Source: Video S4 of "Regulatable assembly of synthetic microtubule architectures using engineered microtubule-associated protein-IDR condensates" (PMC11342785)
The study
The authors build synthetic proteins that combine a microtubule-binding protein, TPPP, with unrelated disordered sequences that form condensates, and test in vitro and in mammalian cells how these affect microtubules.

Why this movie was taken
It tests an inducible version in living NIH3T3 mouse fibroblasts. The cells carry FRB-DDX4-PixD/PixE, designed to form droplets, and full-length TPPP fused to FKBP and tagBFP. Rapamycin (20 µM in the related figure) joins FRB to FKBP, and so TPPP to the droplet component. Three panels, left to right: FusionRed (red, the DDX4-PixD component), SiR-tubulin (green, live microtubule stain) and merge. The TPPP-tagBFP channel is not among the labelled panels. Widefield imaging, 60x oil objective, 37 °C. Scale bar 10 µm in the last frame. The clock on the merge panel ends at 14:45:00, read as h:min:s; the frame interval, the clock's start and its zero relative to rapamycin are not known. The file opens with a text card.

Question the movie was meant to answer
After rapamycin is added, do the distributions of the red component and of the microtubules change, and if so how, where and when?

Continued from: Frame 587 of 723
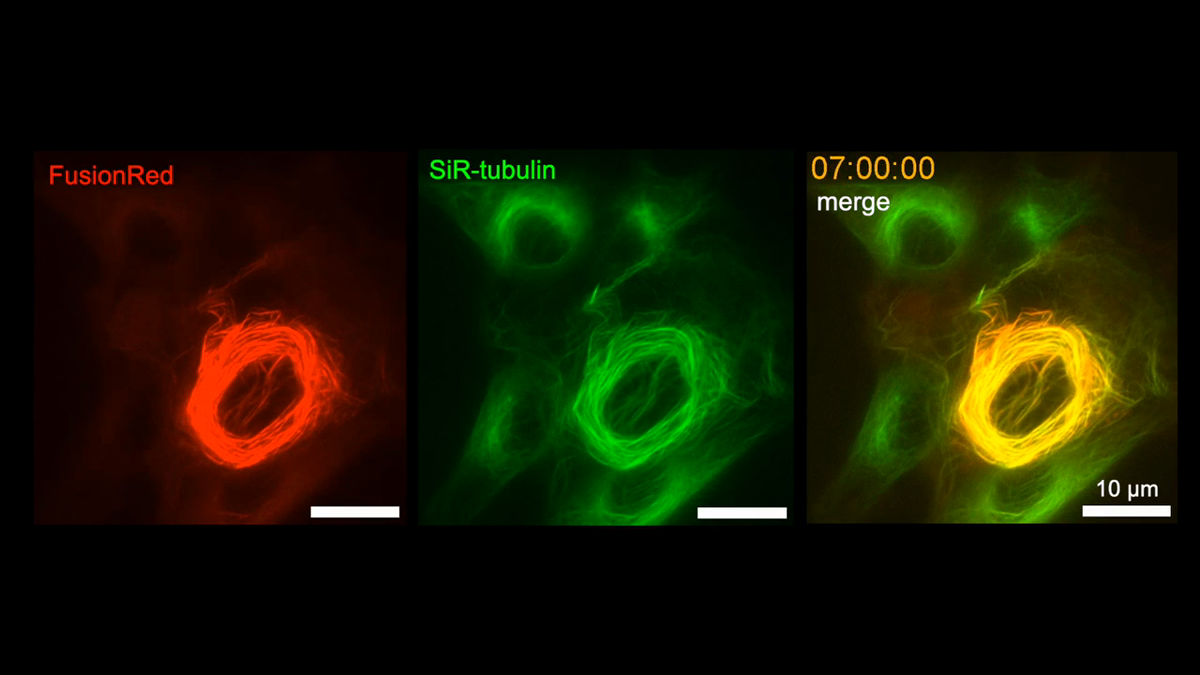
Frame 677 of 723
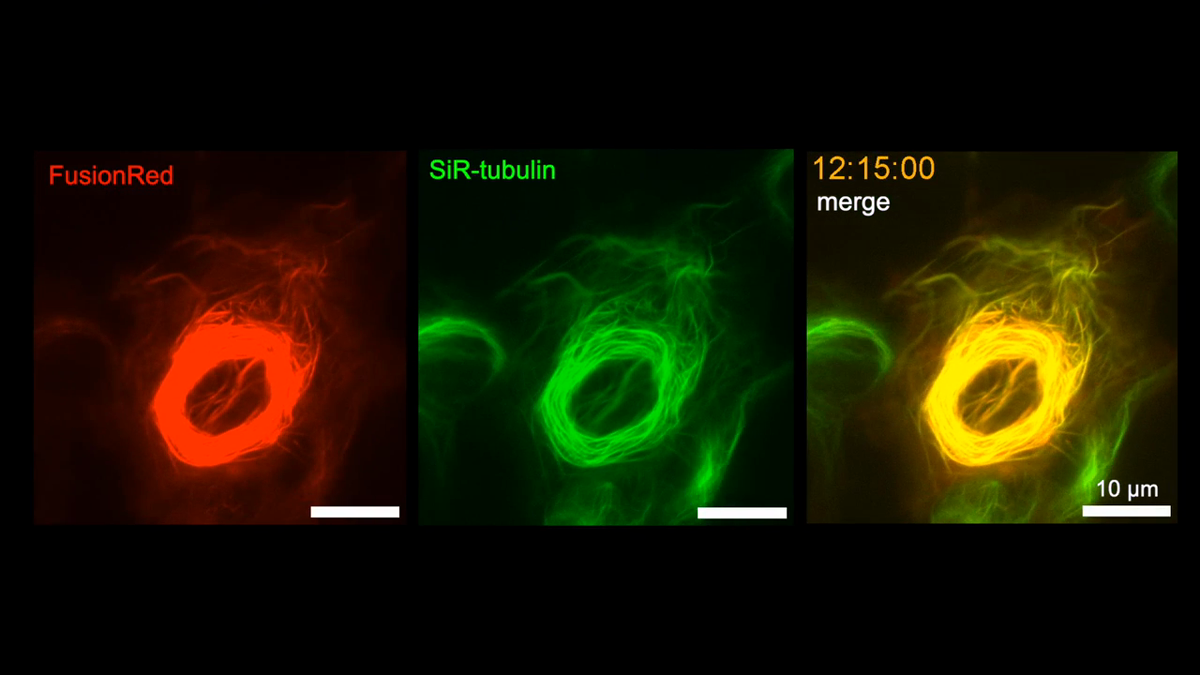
The scaffold keeps accumulating on a microtubule cage that is itself changing little. Between 07:00:00 and 12:15:00, FusionRed in the ring brightens until it saturates, from about 09:00:00, and its strands blur together, while SiR-tubulin rises only about a fifth, levels off by about 09:45:00 and still resolves them. The thinner strands crossing the opening are not saturated, and there FusionRed contrast rises by roughly 60% against about 10% for SiR-tubulin. More scaffold per microtubule is therefore likely, perhaps from continued synthesis, although unknown dye occupancy prevents a strict comparison.

The straight strand is gone by 07:45:00, replaced by loose, wavy ones, so any tension along it was short-lived. Fine strands then spread into the lobe as the neighbour above it leaves. By 11:15:00 they have gathered into fewer, thicker strands with more FusionRed, some meeting at a focus. Rising scaffold supply probably lets DDX4-TPPP links zip these outer microtubules together too.

A neighbour with very faint FusionRed also tightens its array into a crisp perinuclear arc, so compaction may not need much scaffold; the taxane-based dye or changing cell shape could contribute.

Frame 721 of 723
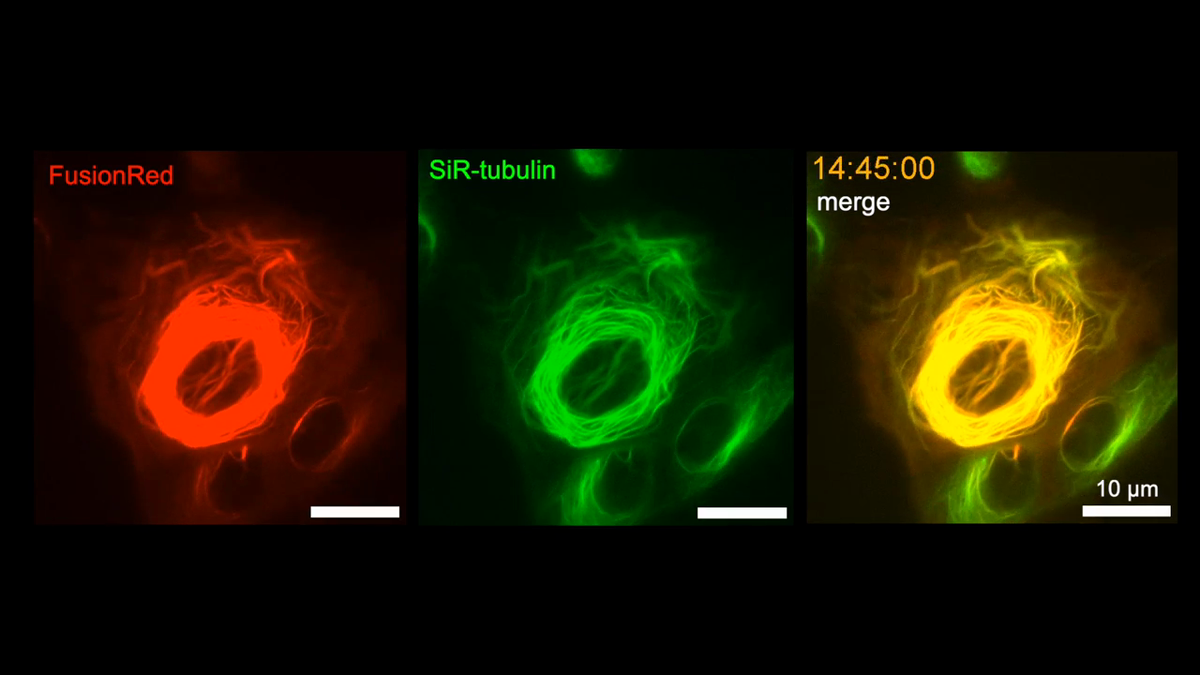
The fibroblast ends with its scaffold still on microtubules, while the loosely coated outer strands fold toward the stable perinuclear cage. The lobe first extends further: a long FusionRed-rich strand runs out along a narrow side protrusion between about 13:00:00 and 14:00:00. The protrusion then withdraws, and the lobe's long strands shorten and kink, mostly in the last 45 minutes. Cell retraction or motors probably drive this, with DDX4-TPPP links joining strands that are pushed together. The ring itself hardly changes, and a diffuse FusionRed haze spreads without round droplets, perhaps unbound scaffold or out-of-focus light.

The neighbours show that scaffold does not simply follow tubulin. In one, FusionRed concentrates on a thin perinuclear arc while the brighter SiR-tubulin array opposite stays nearly bare; a short rod beside another, swinging round by 14:15:00, is similarly scaffold-rich. Scaffold self-association may favour already-coated filaments, although dense coating could also limit dye binding.

Overall, scaffold starts relocating within 15 minutes and is mostly on microtubules by 45, while compaction takes hours; without a no-rapamycin control or TPPP signal, causation remains inferred.

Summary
The switch is designed so that rapamycin clamps FRB on the DDX4-PixD/PixE scaffold to FKBP on TPPP, giving a droplet-forming scaffold many microtubule-binding arms. At 00:00:00 the fibroblast holds dozens of scaffold droplets beside a perinuclear ring of thin microtubules. By 00:15:00 about half the round droplets have gone and many are drawn out along neighbouring filaments; by 00:45:00 only about a fifth remain, scaffold lines the ring and short outer rods, and the microtubule array is still arranged much as before. By 01:45:00-02:00:00 the strands are thicker and more distinct. Between about 02:30:00 and 07:15:00 a side lobe withdraws, and its coated strands kink, fold and mostly join the ring, probably moved by motors or actin and held by DDX4-TPPP crosslinks. The ring then persists; SiR-tubulin levels off by about 09:45:00, while FusionRed keeps rising on unsaturated strands. Fine strands spread into a lobe from about 09:00:00, gather by 11:15:00, and fold inward mainly after 14:00:00, when a late protrusion also withdraws. No round droplets return.

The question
The movie answers partly. Both distributions clearly change: scaffold starts moving from droplets to perinuclear and outer microtubules within 15 minutes of clock zero and has mostly arrived by 45 (frames 157, 165, 473, 481), then microtubules thicken by about 2 hours and compact around the nucleus over several more (frames 185, 275, 587). The ring persists while outer strands gather late (frames 403, 721). Attribution to rapamycin is less secure. Its addition time is unknown, TPPP is not displayed, no untreated control appears, and only one cell here responds strongly. Two companion movies help: other fibroblasts with the same pair (Movie S5) also lose droplets and coat perinuclear microtubules, while cells with the same scaffold but only TPPP's core (Movie S8) still hold round droplets after 16 hours. Relocation therefore probably needs full-length TPPP, not just dye, light or scaffold. The ring predates the change, full-length TPPP alone can make perinuclear bundles (PMC4542545), and SiR-tubulin, which brightens steadily in the ring, could stabilise microtubules. The movie thus supports reinforcement of an existing cage, not its creation.

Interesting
First, scaffold moves to microtubules, whereas the title card describes recruiting TPPP into a hub. Droplets stretch along filaments where they sit, while total FusionRed barely changes, so microtubule binding probably outcompetes droplet cohesion by wetting. Liquid bridges of other condensates can bundle microtubules in vitro (PMC13308056). I am confident of the relocation and moderately sure of spreading over dissolving and rebinding. Imaging every few seconds with TPPP visible, plus a TPPP mutant unable to bind microtubules, would test this.

Second, outer strands buckle and fold toward the nucleus. Stiffened bundles may be compressed by retraction or carried by motors. The folding is clear, its cause a guess. Dynein, kinesin-1 or myosin II inhibition, with a membrane marker, would test this.

Third, scaffold coats microtubules unevenly: in a neighbour it concentrates on a thin arc while a brighter tubulin array stays nearly bare (frames 403, 721). Scaffold self-association or a preference for stable microtubules could explain it. I am moderately sure, because dense coating might block the dye. FRAP, tagged tubulin and acetylated-tubulin staining would help.

